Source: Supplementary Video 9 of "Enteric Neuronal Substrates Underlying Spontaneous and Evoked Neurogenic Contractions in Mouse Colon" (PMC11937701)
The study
The authors image calcium in genetically defined myenteric neurons of unparalysed, ex vivo whole mouse colon, together with tissue movement, during spontaneous and evoked activity.

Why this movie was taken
It tests brush stimulation of the distal (anal) mucosa, for comparison with a proximal-brush movie said to show the same neurons. Nos1-GCaMP6f mice express the calcium sensor GCaMP6f in nitrergic neurons (greyscale, brighter when calcium rises). The middle colon is opened and pinned flat, mucosa down; proximal is left, distal is right, so the brushed site is outside the view. Single panel, widefield, 20× objective. Methods: 2-minute recordings at 20 frames per second, with five brush strokes over 5 s starting 30 s in; the file's playback timing is not confirmed. No clock or scale bar. The blue outline and the yellow bar with a white mark are unlabelled. Outline size and visible cell pattern differ between first and last frames; the reason is not stated.

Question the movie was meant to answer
How, if at all, do calcium signals in nitrergic neurons and tissue position change around distal mucosal brushing, and do all cells behave alike?

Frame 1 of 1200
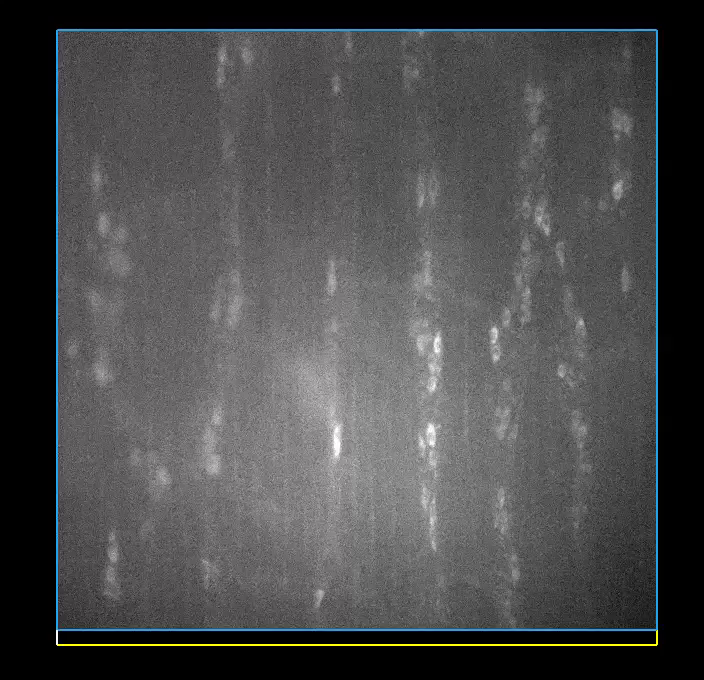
The enteric nervous system controls the colon locally, and this frame shows one part of it, the nitrergic neurons of the myenteric plexus, between the circular and longitudinal muscle. Their cell bodies cluster in ganglia strung into roughly parallel rows across the gut's long axis, and some distal rows branch or meet. Fibres are hardly resolved, and muscle, glia and other neuron classes are unlabelled.

From other work, most nitrergic neurons are inhibitory motor neurons, whose nitric oxide relaxes muscle, or descending interneurons, and they project mainly anally. Stroking the mucosa excites sensory neurons directly and through enterochromaffin serotonin, which typically recruits contraction oral to the stimulus and relaxation anal to it. Brushing distally places these neurons on the oral side, so the test is whether ascending input excites, silences or bypasses them. Because the muscle is unparalysed, its response should also move the tissue.

This opening frame presumably precedes brushing. Many somata are faintly visible, while a few in the middle rows are much brighter, some with dark centres, probably nuclei excluding GCaMP6f. That unevenness could reflect ongoing activity, resting calcium or expression; one frame cannot separate them. Proximal cells look blurred, probably from focus, so their dimness does not show inactivity.

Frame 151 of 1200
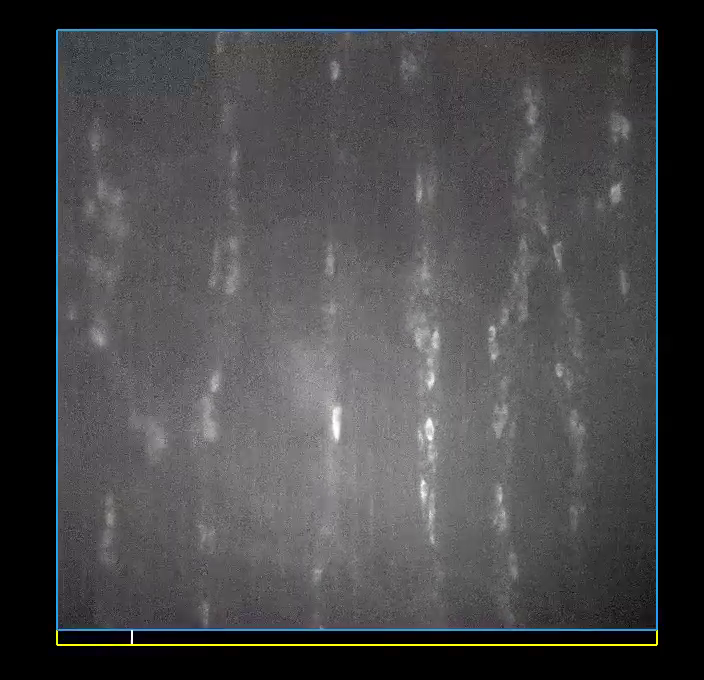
The nitrergic neurons appear to be spontaneously active in small, unsynchronised groups. If the file covers the whole recording, brushing has not yet begun. About a third of the way through this interval, several somata in the middle row brighten, along with single cells in neighbouring rows, and most then fade while nearby cells change little. Such brief, cell-specific rises probably report bursts of firing driven by local synaptic input; focus shifts could contribute, but should not pick out single cells. One bright neuron just proximal to that row stays bright throughout, so its brightness may reflect sustained calcium or high expression. Part of the opening unevenness was therefore activity.

The colon wall also moves. Proximal ganglia slide about 4% of the field along the circular axis, mostly in an early step and a smaller later one, while the distal rows rock back and forth by about 2% and end close to where they began. This shear fits uneven circular muscle shortening, or passive pull from contraction outside the view. No field-wide calcium rise accompanies it.

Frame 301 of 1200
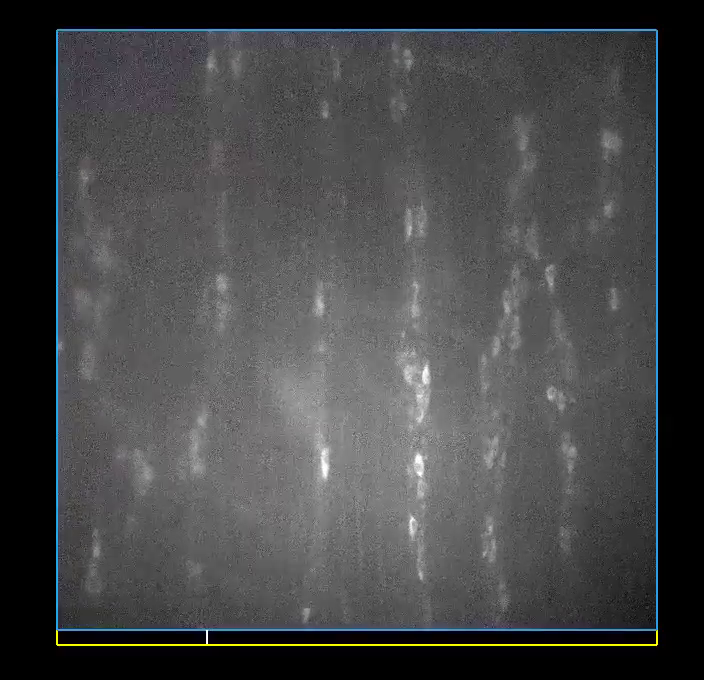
The nitrergic neurons keep up their asynchronous, cell-specific activity. If the file spans the whole recording, this is still baseline, with brushing due about now. A soma in the row proximal to the other distal-branching cells dims early, right after the previous frame. Later, a neuron touching the persistently bright one brightens and fades again, while several somata in the upper part of the middle row's bright cluster rise together and most decline by the end, leaving one bright. That staggered timing within and between neighbours favours separate bursts of local drive over one common input.

The wall moves more broadly than before. All rows drift back along the circular axis, opposite to the earlier proximal slide, and about 2% of the field orally, with pauses and reversals. The distal rows, which only rocked earlier, swing more widely, by up to about 6% of the field, and the outermost row ends with the smallest net displacement. This probably reflects changing circular muscle tone plus some longitudinal shortening or pull from outside the view. Ganglia move together without a field-wide calcium rise, so movement alone does not recruit all these neurons.

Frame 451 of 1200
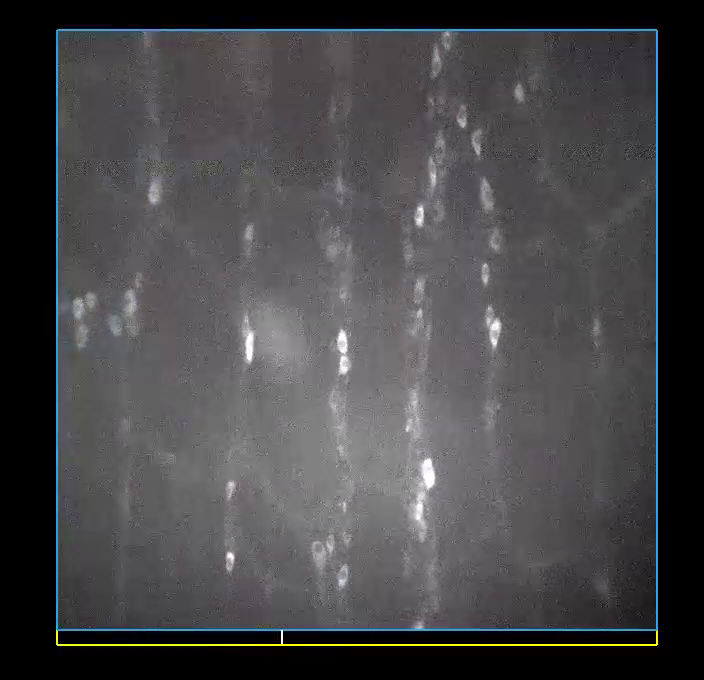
The colon wall now makes its largest movement so far, and the nitrergic neurons split: some lose calcium at its onset and others flare during it. If the file covers the whole recording, brushing fills the first third of this interval. Through most of that time calcium shows no common rise. The wall creeps anally by about 3% of the field and, near the end of the third, starts a circular slide. It then moves orally by about a third of the field and rebounds by well over half, while the circular slide continues before levelling off. Row spacing changes little, so the visible tissue is probably pulled by shortening oral to the view, consistent with an ascending reflex, although a spontaneous contraction remains possible.

Just before the oral shift, about a third of the trackable somata dim by more than a quarter, including much of the middle row's upper cluster, while the persistently bright proximal neuron does not. Softening focus exaggerates this but should not spare single cells, so some neurons probably fell silent. During the shift, a soma in the more distal branch flares, two touching middle-row cells brighten, and a neuron in the adjacent row peaks later and stays bright. This suggests selective excitation, synaptic or stretch-driven. Ganglia and fine strands then sharpen, so modest brightening elsewhere is uncertain.

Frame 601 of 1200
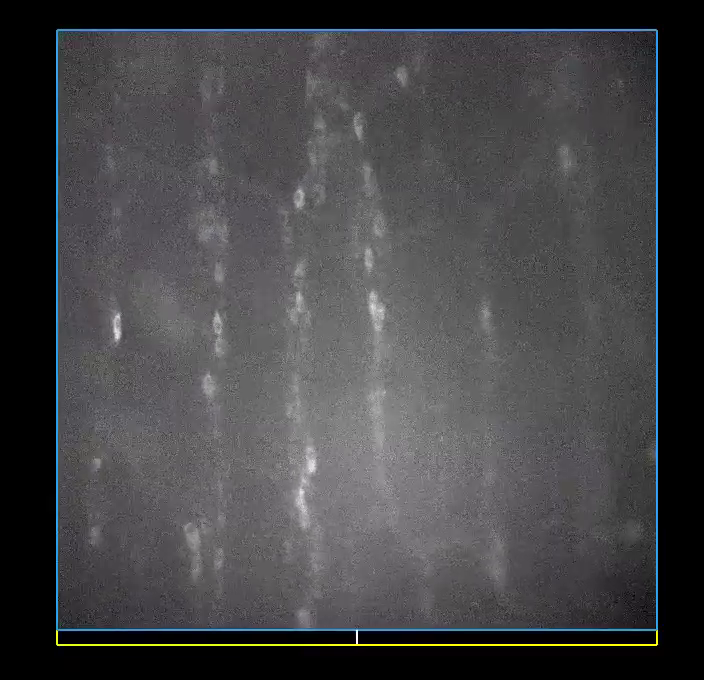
The colon wall is being pulled orally again, while most of the strongly active nitrergic neurons lose calcium. The shift is slow at first, sharpest in the later part of the interval, then slows, carrying the ganglia about a fifth of the field with little circular drift. Proximal rows travel slightly farther, so the spacing between several rows widens late. That fits shortening oral to the view stretching compliant tissue here. If the file covers the whole recording, the fast phase comes about 20 s after brushing, so it could be a delayed reflex component or a spontaneous contraction.

A soma in the row proximal to the middle row dims first, before the fast shift; the distal-branch cell and touching middle-row pair follow, and the very bright neuron in the adjacent row fades last. Their bursts probably ended at different times, letting calcium clear, although late blurring exaggerates the dimming. Meanwhile another soma near the pair brightens against this trend, probably reflecting selective excitation.

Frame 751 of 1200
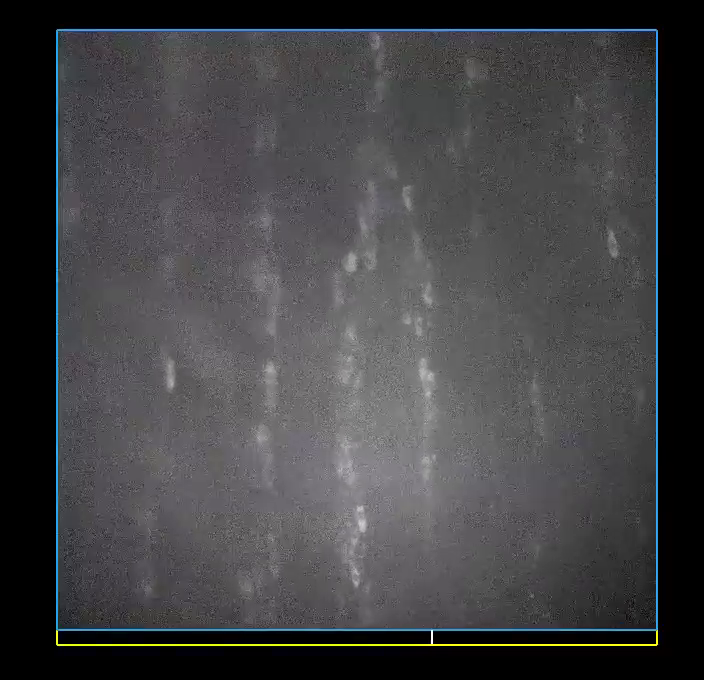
The colon wall partly recoils from its oral pull, while nitrergic activity keeps subsiding in a cell-specific way. The ganglia first drift mainly along the circular axis, then nearly pause, then jump anally and further along that axis in the final sixth of the interval. The anal return is about a tenth of the field, and row spacing barely changes, so the tissue moves largely as a sheet. Oral muscle probably relaxes, although contraction anal to the view could also pull it. Circular displacement is nearly twice as large distally as proximally, reversing the opening shear and suggesting that the strongest circular pull is now more anal.

Before the jump, somata in the row proximal to the middle row dim, and the bright most proximal neuron fades more gradually. One of the touching middle-row cells stays bright longer. The most distal soma sharpens as it brightens, so focus may explain its rise. No field-wide calcium rise accompanies the jump. If the file covers the whole recording, that jump comes nearly 40 s after brushing. It could be the recovery from a contraction evoked earlier, or ongoing spontaneous motor activity.

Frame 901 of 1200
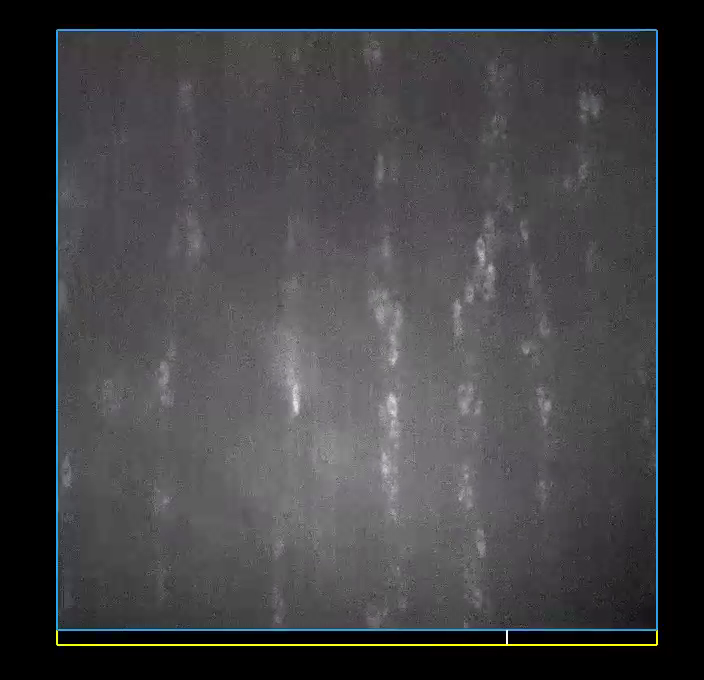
The colon wall keeps recoiling anally, while nitrergic calcium rises and falls in individual cells rather than across the plexus. After a short, mainly circular shift, the ganglia move anally fastest early on, then slow progressively, covering about a fifth of the field and bringing proximal rows into view. They travel as a near-coherent sheet, so this decelerating return fits oral muscle relaxing and stretched tissue recoiling; contraction anal to the view could also pull it.

The touching middle-row cells and their neighbours look brighter as their row moves into better focus, so their calcium is uncertain. As motion slows, a soma low in the bright proximal neuron's row flares several times in quick succession and fades, and late on a soma in the upper middle row brightens in short bursts. This staggering suggests separate inputs rather than one stretch-driven response. The bright proximal neuron also brightens at first, but overlapping diffuse glow leaves its calcium uncertain. If the file covers the whole recording, brushing ended 40–55 s ago, so this could be slow recovery from an evoked contraction or ongoing motor activity.

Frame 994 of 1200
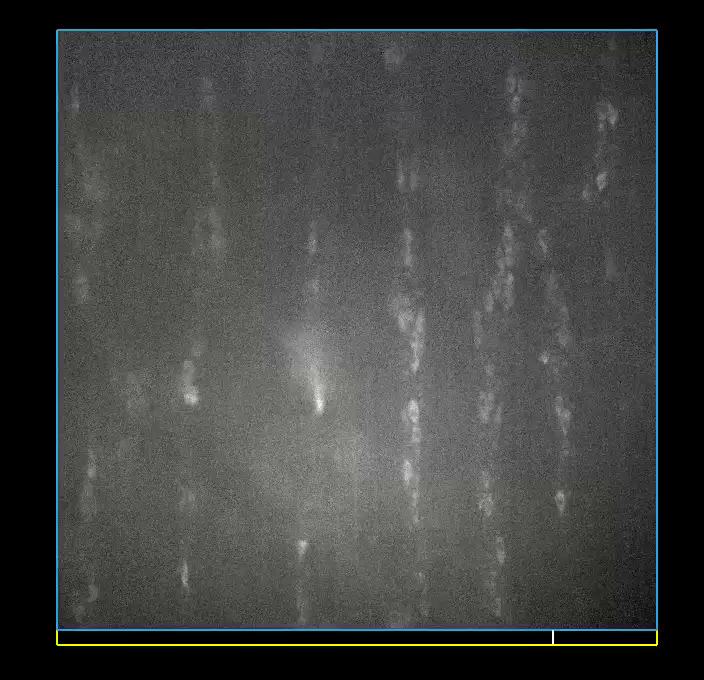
The colon wall is settling, while nitrergic neurons keep firing in scattered, brief bursts. The ganglia creep anally in small steps with a pause early on, covering only about 4% of the field, and proximal rows travel slightly farther than distal ones. The resulting slight closing of row spacing fits residual oral stretch relaxing, though anal pull is still possible.

Calcium changes stay cell-specific. Somata in the upper, proximal branch dim early, and one just below them fades later. From about a third of the way through, a soma low in the persistently bright neuron's own row flares, weakens and recovers near the end. A soma low in the middle row peaks near the interval's middle. The distal-branch cell dims, then brightens again, and a far-distal soma flares briefly. Late on, two somata in the row proximal to the persistently bright neuron brighten.

With so little movement, defocus or stretch is less likely to explain these changes; local synaptic drive or intrinsic firing is likelier. If the file covers the whole recording, brushing ended 55–64 s ago, so this is probably ongoing activity.

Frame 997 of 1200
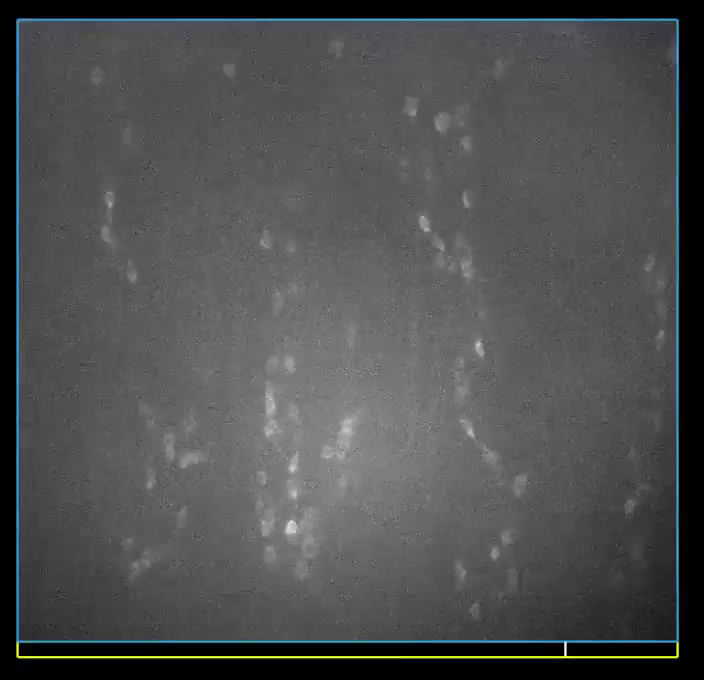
The tissue did not do this: at this point the pattern of labelled neurons is replaced outright, with a changed image outline, so the file cuts to another field or recording. No neuron can be matched across the cut, and neither movement nor calcium should be compared across it. The new cells are presumably nitrergic too, but nothing in the frames confirms it.

The new field shows rounder, better-separated somata in fewer, more widely spaced and irregular rows, with cells strung obliquely between some of them. Different stretch, region, focus or magnification could explain this. One soma in a row proximal to the field's centre is much the brightest, with several moderately bright ones scattered elsewhere. This could reflect activity, resting calcium or expression. Little changes in the frames after the cut, so no response can be read yet, and the stimulus state is unknown.

The progress mark stands at 83% of its bar on both sides of the cut, so the first clip looks like a longer recording cut short rather than a complete one. A companion movie with its own clock runs at ten frames per second over two minutes. On that scale brushing would fall at about frames 301–350 and the large oral shift would begin as it ended; this remains an inference.

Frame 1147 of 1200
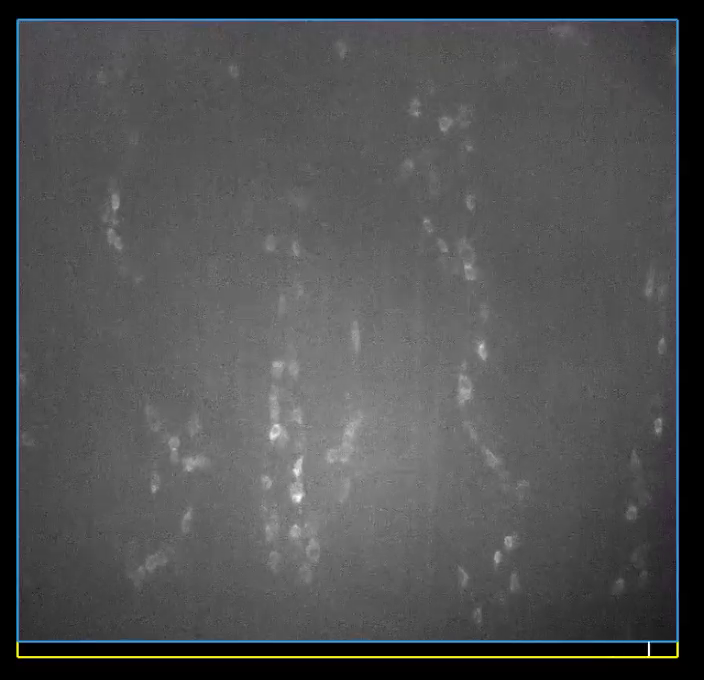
In this second field, the labelled, presumably nitrergic neurons fire in staggered, recurring bursts while the colon wall hardly moves. Ganglia shift by less than a soma's width and row spacing is nearly unchanged, so large tissue displacement is not needed for this activity.

The initially brightest soma dims first, as another in the same paired row brightens, but it then bursts again several times. That second cell also fades and brightens again twice. In the short oblique group just distal to this row, one cell flares repeatedly, most strongly late on, and then declines; its upper neighbour sometimes flares with it and sometimes alone. A soma in the paired row's distal column also flares repeatedly and is bright at the end. In the next distal row, a soma dims, flares again and fades.

Some neighbours change little, and dark nuclei stay visible in several somata, so defocus is an unlikely main cause. Across the field, cells show almost no shared timing and the typical brightness stays level. Separate synaptic inputs or intrinsic firing probably drive these bursts. No common excitation or silencing marks a brush response, and the bar follows file position across the cut, so it cannot time a stimulus in this field.

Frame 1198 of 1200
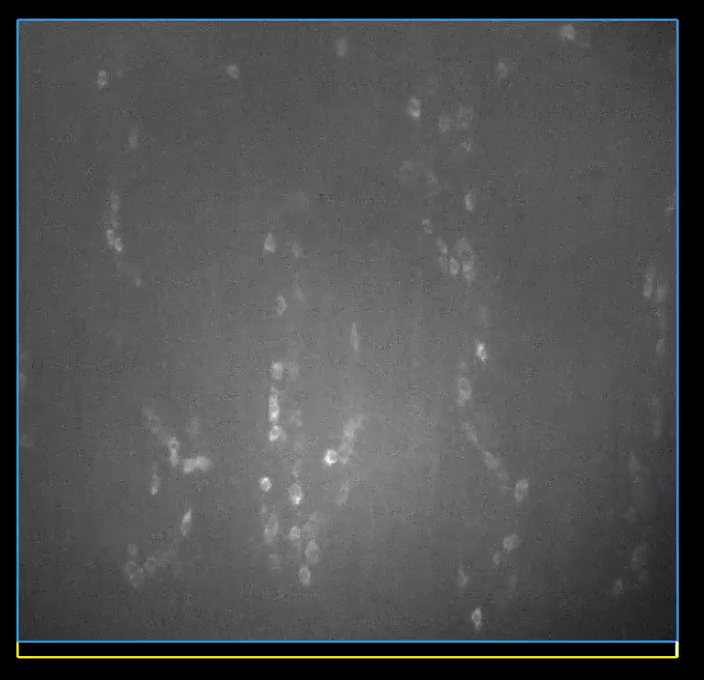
The labelled neurons keep bursting, and touching cells can fire either together or out of step. In the short oblique group, one soma brightens first and fades as its neighbour flares, and the same order then repeats, with the neighbour still fairly bright at the end. Earlier these two had also flared together and separately, so the order is not fixed. In the paired row, the low soma that had just flared dims at once and partly recovers twice. Two side-by-side cells below it then flare together, but one fades sooner. Late on, a persistently bright soma dims while the cell above it brightens again.

Simultaneous flares could reflect shared input, while the alternation probably reflects different inputs or intrinsic firing; chance overlap of independent bursts could produce both. Ganglia hardly shift, so large movement is not driving this.

These cells therefore do not behave alike. With the cut and an unknown stimulus time, nothing in this second field can be attributed to distal brushing.

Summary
The colon's myenteric plexus turns sensory and mechanical input into local motor output. In other work, its nitrergic neurons mostly relax muscle or carry signals anally. GCaMP6f reports their calcium here; the muscle is unlabelled, so its action is inferred from ganglia being carried along.

In the first field (frames 1 to about 995), single somata and small groups brighten at different times. The ganglia slide and rock along the circular axis through frame 301. From about frame 325 they creep anally by about 3% of the field. Near frame 345 about a third of trackable somata dim. From about 357 to 399 the wall moves orally by about a third of the field, while a few other neurons flare. It rebounds by well over half, is pulled orally again by frame 601, and then recoils anally to the cut, ever more slowly after about frame 821. Muscle shortening oral to the view, then relaxing, probably drove this.

By frame 997, the file has cut to another field or recording, whose cell type is presumed rather than confirmed. There, through frame 1198, neurons burst repeatedly while the tissue hardly moves. If the first field follows the two-minute protocol at ten frames per second, as a companion movie's clock suggests, brushing falls at about frames 301–350.

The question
The movie answers this partly. It clearly shows that nitrergic neurons do not behave alike: near the start of the oral shift some lose calcium, while others become very bright by frames 377–451. It also shows large tissue displacement in the first field, with a second oral pull by frame 601 and recoil by 751 and 994.

In the probable brush window no common calcium rise is seen through about frame 340. In the companion proximal-brush movie, the same field of cells brightens widely at the matching time, so the contrast supports a directional difference. It is one trial each.

It does not prove that distal brushing caused the contraction. The brush is outside the view, no stimulus mark is identified, and the cut removes the end of the recording. The oral shift begins as brushing should be ending, which fits an evoked contraction with an ascending component, but a spontaneous contraction fits too.

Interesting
First, dimming of some neurons precedes the flaring of others (frames 341–399). This could mean that inhibitory motor neurons fall silent to release the muscle while a different nitrergic class is excited. Confidence is moderate for the split and low for the classes, because focus softens at the same moment. A calcium-insensitive reference label and identification of cell types would test it.

Second, large movement and nitrergic calcium are only loosely coupled: the second oral pull (frames 451–601) comes as most active somata lose calcium, and bursts continue in nearly still tissue (frames 997–1198), where cells share almost no timing. Confidence is moderate. Controlled stretch with muscle paralysed would test whether only some neurons respond to stretch.

Third, net circular displacement is larger proximally early (frames 1–151) but larger distally later (frames 601–751), suggesting that the site of circular pull shifts. Confidence is moderate for the shear and low for its cause, since pinning and passive pull contribute. Wider-field strain mapping with muscle calcium imaging would locate the contraction.

